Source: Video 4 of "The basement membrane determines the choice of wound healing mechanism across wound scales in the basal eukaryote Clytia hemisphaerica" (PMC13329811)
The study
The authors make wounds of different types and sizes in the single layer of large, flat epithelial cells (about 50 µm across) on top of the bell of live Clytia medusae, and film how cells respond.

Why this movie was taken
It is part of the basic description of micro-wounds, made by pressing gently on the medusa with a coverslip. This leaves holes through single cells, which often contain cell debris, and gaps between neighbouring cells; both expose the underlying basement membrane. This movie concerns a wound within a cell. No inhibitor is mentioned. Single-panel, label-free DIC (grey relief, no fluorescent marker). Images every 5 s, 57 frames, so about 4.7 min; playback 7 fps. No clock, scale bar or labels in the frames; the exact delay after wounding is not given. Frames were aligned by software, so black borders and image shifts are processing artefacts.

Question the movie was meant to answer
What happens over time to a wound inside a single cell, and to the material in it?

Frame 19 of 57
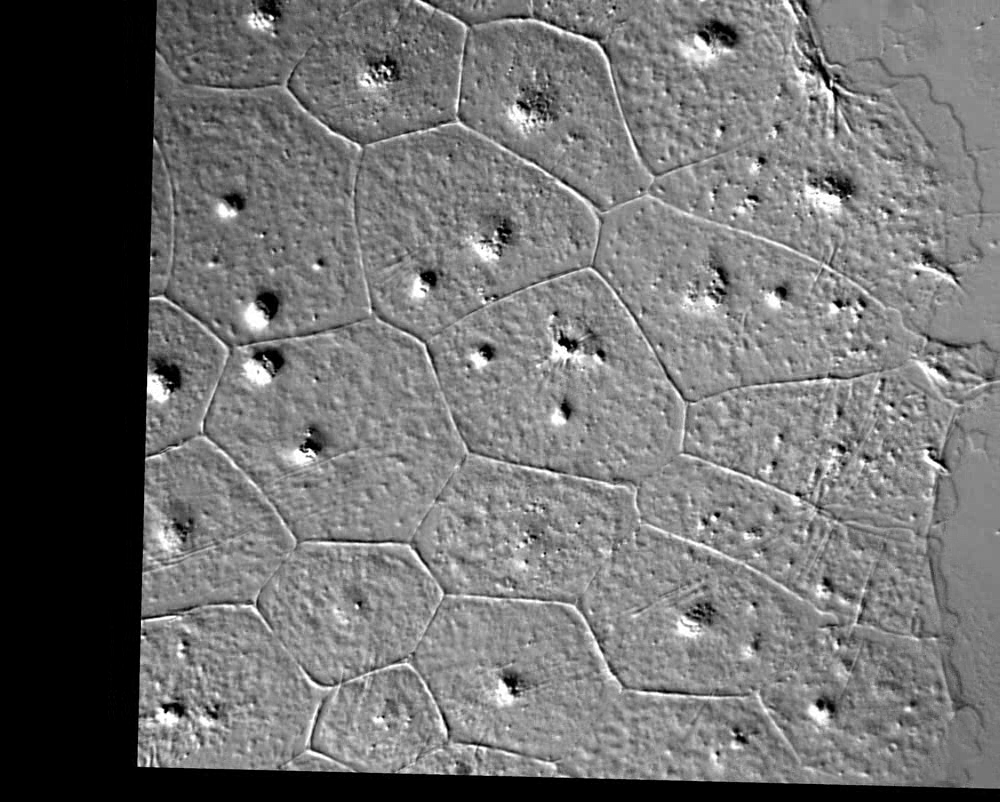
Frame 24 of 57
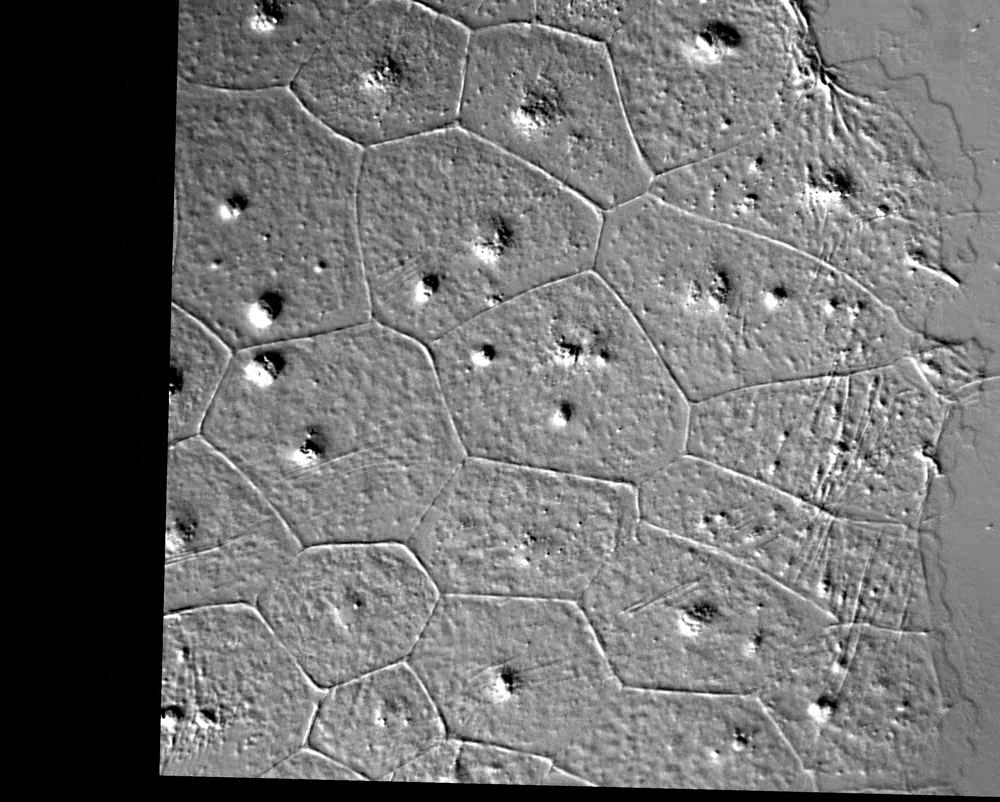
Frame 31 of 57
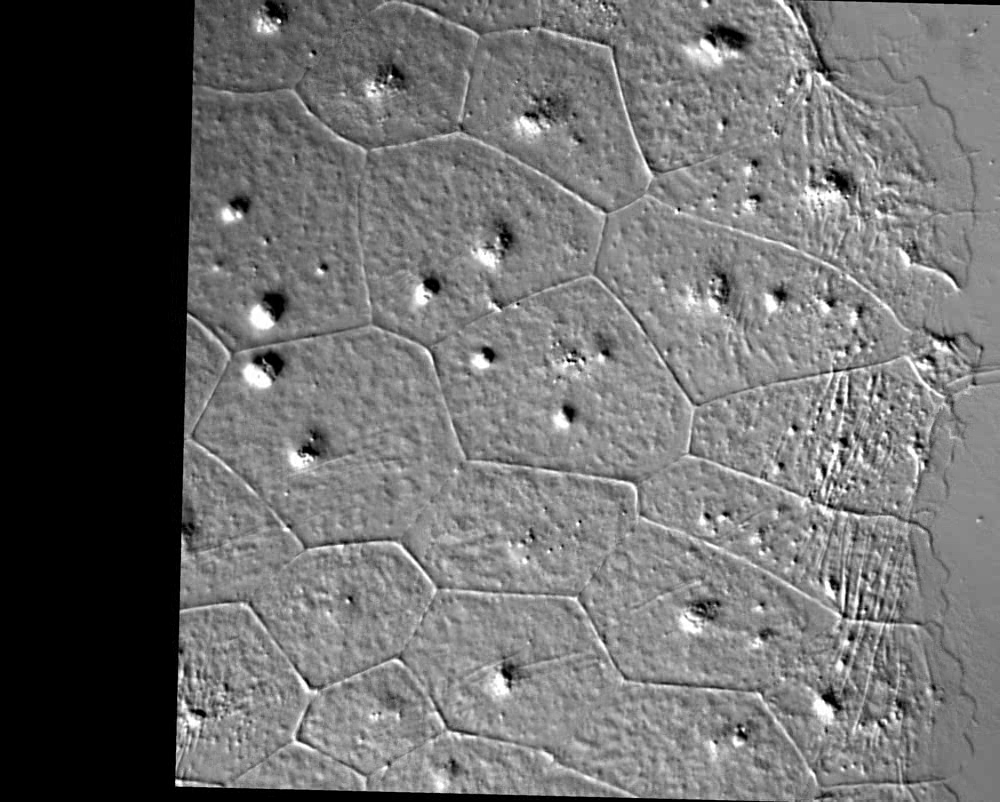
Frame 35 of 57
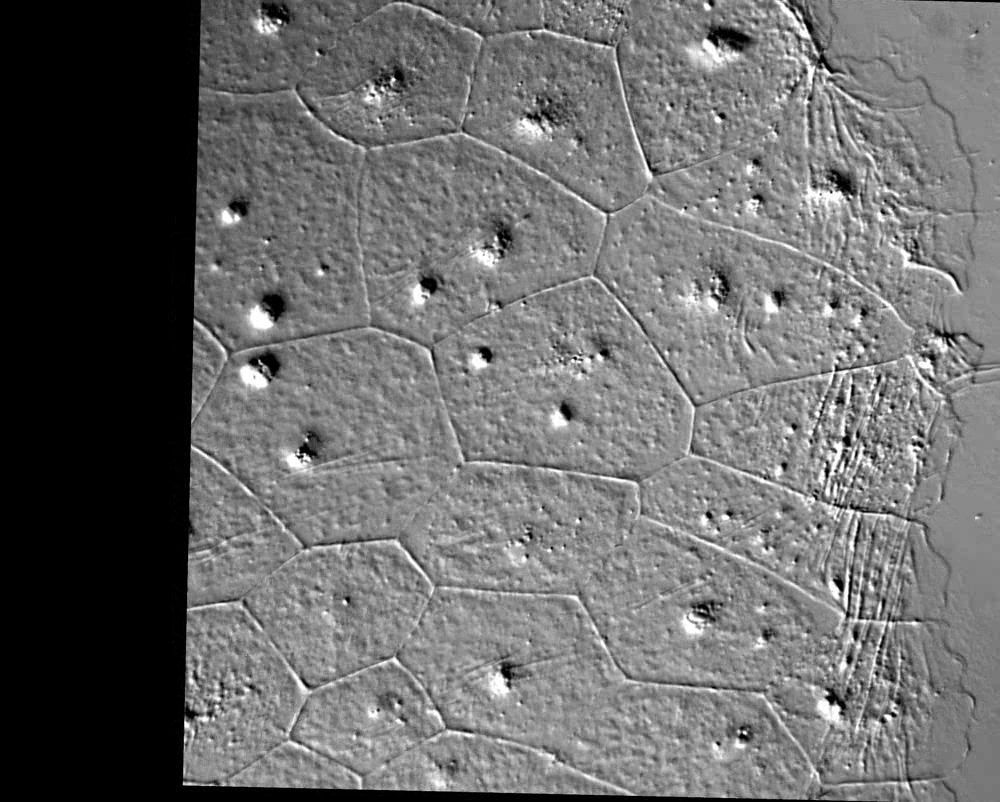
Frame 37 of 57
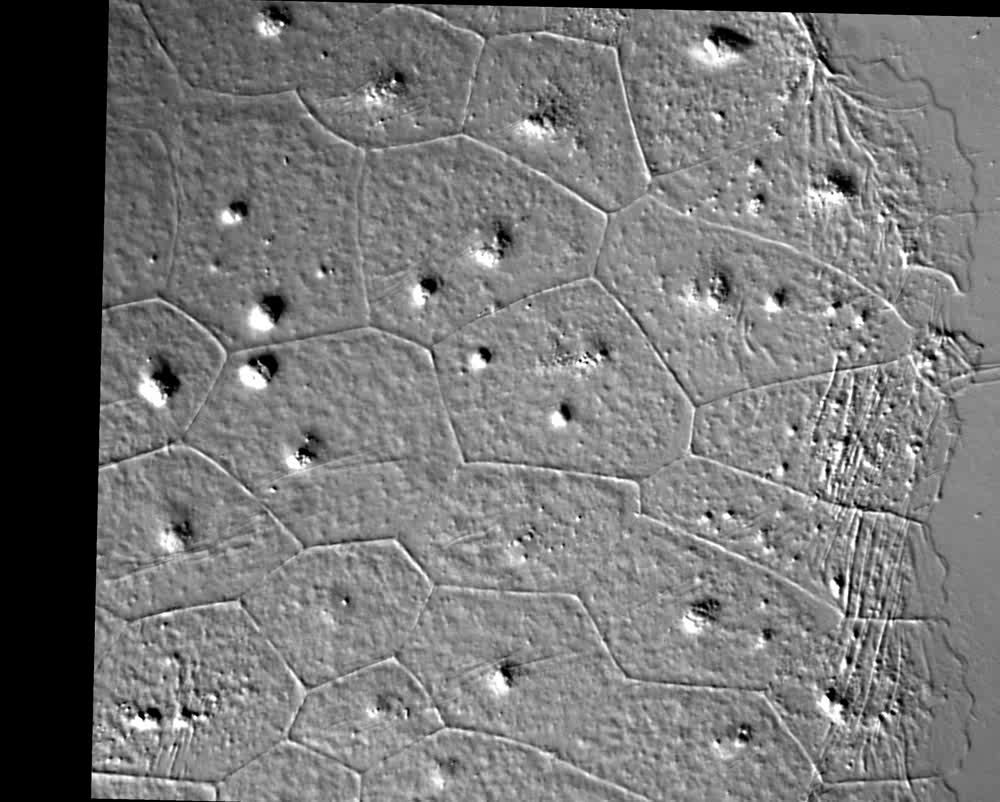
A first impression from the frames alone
A cell without a visible hole goes through its own cycle of folding, pebbling and smoothing. Seen: this cell is fairly smooth apart from its granules until about frame 14. Folds then rise beside the granules (frames 15-25), and the surface becomes a field of small beads and short ridges (about 26-37). It flattens to two clumps and a few lines by 41-44. Notes 10-11 treated the cell as newly in view at frame 37, but part of it is visible throughout and the build-up can be followed. Inference: a contraction-relaxation cycle of about 2 min, resembling the punctured cell's rosette but later, slower and without a visible hole. It could be a delayed response to its resealed border gap, or a contraction triggered by neighbours. Alternatives are surface blebbing, vesicle traffic after membrane repair, or a wound just out of view.

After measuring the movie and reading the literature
A cell without a visible hole puckers, then smooths
In a lightly squashed jellyfish skin, the middle of one cell with no visible hole of its own drew together and spread again within about four minutes, while its surface became folded and beaded and then flattened; what drove this was not tested.

What is missing comes first. No actin, myosin or calcium marker is present, the inhibitor movies gave no usable test, and I did not count border gaps against puckering cell by cell. The cause is therefore untested, and the full cycle was measured in one cell of one movie.

That cell lies at the lower left, far from the bare area. It has no hole of its own in frames 1-10, but a gap at its upper border, about 45 px wide, closes by about frames 9-12. Its local texture then doubles, from 10.7 at frame 1 to 23.2 at frame 35, and falls to 11.4 at frame 45, while the whole-frame value stays level. The surface change accompanies a change of shape: three granule landmarks enclose about 1600 px2 at first, 1062 at frame 23, 1098 at frame 37 and 1551 at frame 47. The right-hand border stays nearly constant, so the middle appears to draw together. Total cell area could not be measured, one landmark is lost in frames 24-36, and one distance recovers only partly. Narrowing begins by frames 7-10, earlier than the first reader thought.

Some results count against a special cell. Three of ten control patches rose about 1.5-fold and fell again at other times. Other cells also shrank early. A cell with a visible border gap stayed flat. None of five other movies shows a complete rise and fall; in untreated S2 a cell with no seen hole becomes pebbled but has not relaxed by frame 76. The blebbistatin movie had more flagged tiles than this one, although debris makes them unreadable. One upper neighbour without a hole had a weaker, earlier bout, frames 6-15.

I favour active central contraction followed by relaxation, with surplus surface buckling, at about 55%. Passive recoil or pulling by neighbours remains a serious rival at about 30%; the authors note that cells stretched by the coverslip return to smaller areas. Recoil alone does not explain re-expansion.

The paper already says micro-wounds contract and then relax; its Figure 1 shows no cell without a hole being followed. The nearest work opened, the 2017 Clytia study, describes puckers that smooth along closing wounds. In Xenopus, lysate causes a roughly two-minute contraction of unwounded epithelium. What is left as new is a bout centred inside a cell without a visible hole: a modest case of known behaviour.

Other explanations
(a) Passive buckling from tissue recoil or neighbours' pulling, about 30%. For: authors tell reviewers that stretched cells return to smaller areas; early shrinkage also in e1-e2, q1-q2 and the punctured cell; milder texture rises in three control patches. Against: recoil alone does not predict re-expansion, though changing pull from neighbours could.
(b) Surface blebbing or vesicle traffic, with granules moving inside the cell, about 10%. For: beads in f26-37; granules are only proxies for the cortex. Against: long ordered folds.
(c) Hidden or out-of-view hole, about 4%. A smooth patch beside g2 in f1-10 has no rim or debris; parts of the cell leave the frame.
(d) Focus, alignment or brightness artefact, about 1%; whole-frame and control values argue against it.

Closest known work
Nearest: PMC5735930 (opened by keyword), Clytia small wounds: contact, contraction with 'puckers', relaxation. Same tissue and sequence; differs because puckers lie along the closing seam. Left as new: a bout centred inside a cell with no hole, measured in one cell.
PMC13329811 (opened): contraction and relaxation at micro-wounds, including between cells; differs in the same way.
PMC10620158 (opened by keyword): ATP-dependent edge actin in Clytia cells away from the wound; no contraction bout in the passages read.
PMC12516192 (opened by keyword): Xenopus epithelium contracts for about 2 min after cell lysate, also when unwounded; tissue-wide, other animal.
PMC7043108 (abstract only): pulsed actomyosin contraction as a class.

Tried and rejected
Focus or gain change: not supported by whole-frame and control values. Whole-tissue strain: junction distances mostly changed without comparable rebound, though many cells shrank early. Hole inside the cell: none seen in f1-10. Myosin dependence: S6 had 29 of 263 tiles above 1.3, more than the main movie, which if taken at face value speaks against a myosin-driven cause; the frames inspected show floating debris and closing gaps, so I draw no conclusion. S5: 0 of 14 tiles, too few. Landmark tracks across f35-37 failed (correlation 0.08-0.15) and were re-seeded at f39. Searches in checks gave nothing closer.

